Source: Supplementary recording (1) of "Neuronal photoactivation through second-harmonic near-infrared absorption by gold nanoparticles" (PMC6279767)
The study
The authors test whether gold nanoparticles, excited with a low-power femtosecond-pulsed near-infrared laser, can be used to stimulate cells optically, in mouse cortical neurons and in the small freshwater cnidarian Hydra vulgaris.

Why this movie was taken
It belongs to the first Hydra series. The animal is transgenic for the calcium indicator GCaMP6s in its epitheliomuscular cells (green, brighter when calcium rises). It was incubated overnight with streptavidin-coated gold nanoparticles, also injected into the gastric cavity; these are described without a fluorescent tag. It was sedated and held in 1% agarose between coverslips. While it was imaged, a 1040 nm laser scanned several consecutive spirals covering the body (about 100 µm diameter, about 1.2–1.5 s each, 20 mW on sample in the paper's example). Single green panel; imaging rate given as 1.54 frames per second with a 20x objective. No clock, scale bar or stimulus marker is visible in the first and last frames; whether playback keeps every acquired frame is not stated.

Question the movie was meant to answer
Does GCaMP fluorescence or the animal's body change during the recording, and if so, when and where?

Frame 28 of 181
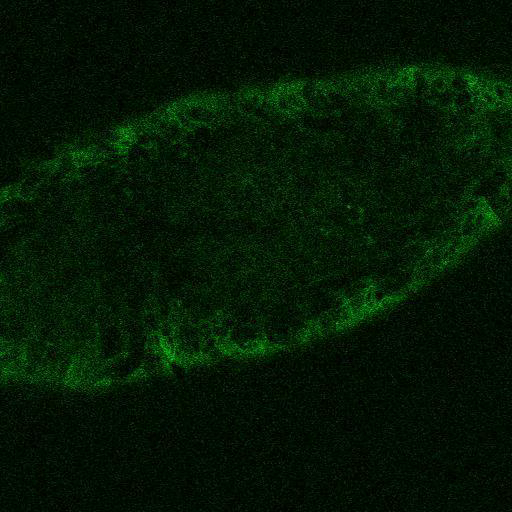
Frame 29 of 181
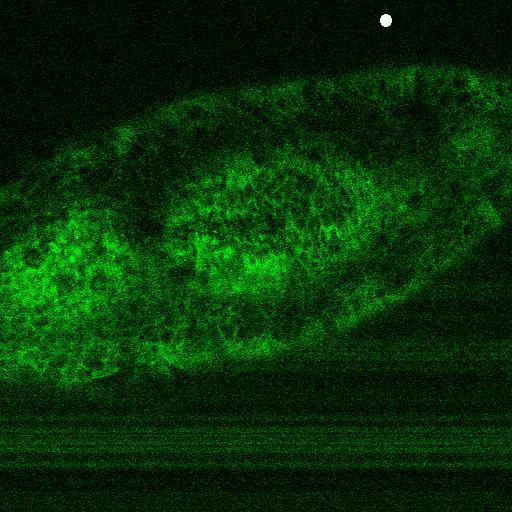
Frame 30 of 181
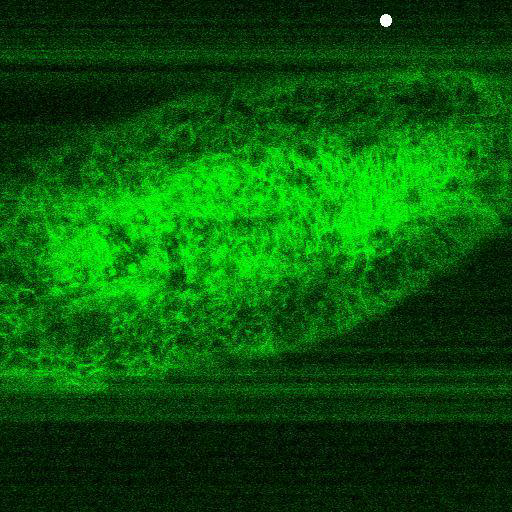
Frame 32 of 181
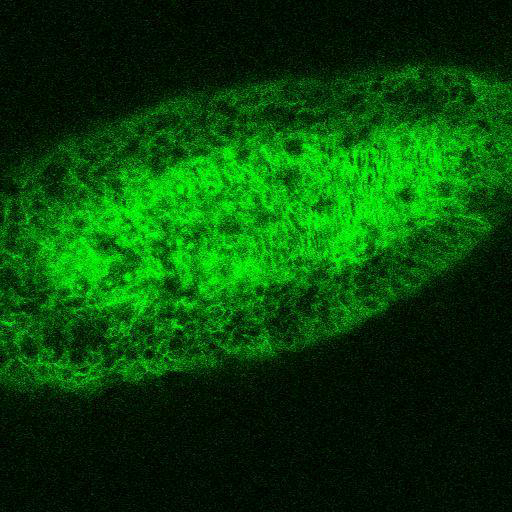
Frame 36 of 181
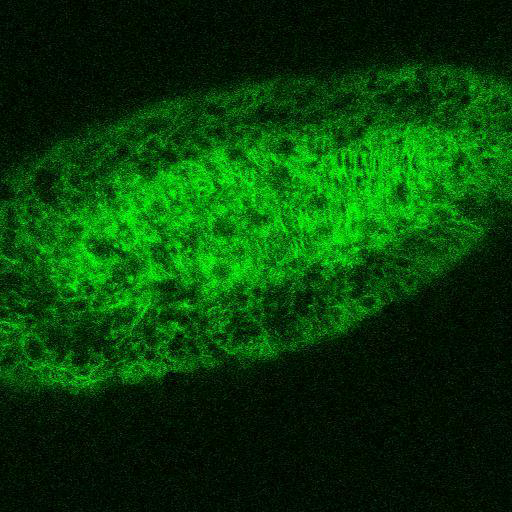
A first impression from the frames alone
The two calcium rises are not locked to the laser rhythm, and the first starts before its own sweep's light. Seen: sweeps recur about every 10 frames, at frames 9, 19, 29, 39, 50, 60, 71 and 81. The rises appear in frames 29 and 42, 13 frames apart. In frame 29 the mid-column patch is already bright in rows above those where background streaks begin. In frame 42 the whole band is brighter in rows below the end of the streaks. Six sweeps give no rise. Established: Hydra fires spontaneous contraction pulses in bursts. Inference: the animal's own pacemaker could explain both rises, with the laser at most modulating it. A delayed effect of sweep 2 on the first rise, and laser triggering of the second, remain possible.

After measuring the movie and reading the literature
Hydra's first "laser-evoked" flash began before its laser
In one Hydra recording, the first of two body-wide calcium flashes that the paper credits to laser scans was already under way about 0.15-0.18 seconds before its own scan's light appeared, so that scan did not start it; what did start it is untested, and the second flash could be laser-driven or the animal's own rhythm.

What cannot be tested comes first: this is one animal with two calcium rises, and no sham, nanoparticle-free or gate-timed Hydra recording is available. Order in time can be measured; cause cannot.

Hydra contracts by itself, its muscle sheet brightening across the body in bursts. A claim that a laser evoked such a rise therefore rests on timing. Here the stimulating laser leaks into the image as full-width streaks, and the image is built row by row, so streak edges act as a clock. Eight sweeps appear. Seven have both edges and last 2.35 frames (SD 0.01), which fixes scan direction and excludes appreciable dead time. Sweep 3 ends at row 438 of frame 31, placing its start near row 255 of frame 29; a weak step in dim tissue agrees.

In frame 29, calcium brightening is already sustained from row 115 at right and 120 in the middle, 0.15-0.18 s before that light across thresholds, and later at left. The same detector fires in none of 22 light-free frames, and none of six other sweeps shows pre-light brightening. So for 1 of 2 rises the credited sweep came second. That is the finding.

Why rise 1 happened is open. It followed at least 4.6 s of flat signal after sweep 2, began in three separate regions, and had no counterpart after later sweeps. A spontaneous pulse fits best. But the companion movie holds a step 3.8 s after its last sweep, and no rise occurs once stimulation ends, so a delayed effect stays possible.

Rise 2 does not precede its light. Its large jump falls 1.3-1.6 s after sweep 4 began, around its end, and a small increase inside the sweep is possible. Laser triggering and a second burst pulse are about equally likely; the 8.4 s gap is longer than listed burst spacings. Two random events would both fall within a frame of light 19% of the time, so two events neither show nor exclude locking.

In the companion movie 2 of 2 responding cells brighten after their own sweep's onset, within 0.8 s, which supports direct local stimulation there; nothing here speaks against it.

The paper says the increases coincide with, and were evoked by, stimulations two and three. Its own trace leaves baseline just before bar 2, uncommented, and it omits an earlier, eighth sweep. The first reader's observation holds. "Not locked to the laser" is shown for the first rise's own sweep only. The biology is ordinary; the worth is a correction to one panel.

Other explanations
(1) Delayed or cumulative effect of sweeps 1-2 on nerve net or tissue, about 25-28% for rise 1. For: two sweeps came before it; no rise occurs after stimulation stops; the late step in MOESM3. Against: at least 4.6 s of flat signal after sweep 2; no similar delayed rise after sweeps 4-8, though refractoriness is possible.
(2) Sweep 4 triggered rise 2, about 45%. For: large jump 1.3-1.6 s after light on, possible small start inside the sweep (frame 41). Against: body-wide and near-simultaneous, unlike the local responses in MOESM3; sweeps 5-8 gave nothing.
(3) Stray light mistaken for calcium in frame 29, under 3%: oval patches rather than full-width streaks, no outside signal in rows 60-149, fixed sweep duration.
(4) Tissue moving into the focal plane. Part of the central brightening may be this; not separable with one channel. Movement would still precede the light. Whole-image shift through frame 29 is at most 0.7 px, which does not test depth.
(5) Continuous imaging laser, which the paper says may lower the threshold. Cannot be excluded; it was not timed to either rise.
(6) Dropped or spliced frames: constant durations and smooth intervals argue against this.

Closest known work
Nearest: PMC7452734 (Yamamoto and Yuste 2020, passages opened): mounted Hydra show spontaneous synchronous calcium rises through the whole musculature, usually in bursts. Same body-wide pattern; no laser, no nanoparticles. What is left as new is only that, in this one published recording, 1 of 2 rises credited to a laser sweep precedes that sweep's light.
PMC6279767 (source, opened): same recording, read as evoked; no sub-frame timing.
PMC8324302 (Badhiwala 2021, passages opened): spontaneous pulses or bursts about once a minute; probability 0.11 of a pulse in a 1 s window without stimulus; touch responses judged against that. Supplies the kind of control missing here.
PMC8144215 (Noro 2021, passages opened): contraction starts within bursts about 1.4-7 s apart; the gap here is longer.
PMC3882753 (Takaku 2014, passages opened): 7-10 spontaneous contractions per hour, abolished without nerve cells. This lower rate makes a chance burst in a two-minute movie less likely than the once-a-minute figure does.
PMC11469744 seen only in a search listing. I found no paper re-examining this movie.

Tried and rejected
Rejected: streaks as the source of the frame 29 patches; bottom-to-top scanning; row dead time; pre-light brightening as a general feature of sweeps (absent in the six others testable); detector false alarms (0 of 22 light-free frames). Corrected after checking: frame 41 is not clearly flat; MOESM3 responses are not all within a second of light, because the upper cell steps again 3.8 s after the last sweep. The automatic step finder failed on sweep 3's end (row 385; background trace shows 438) and was soft on sweep 2's end (310 against 330), so the outside-tissue trace was used. Not separable: calcium rise from depth movement.

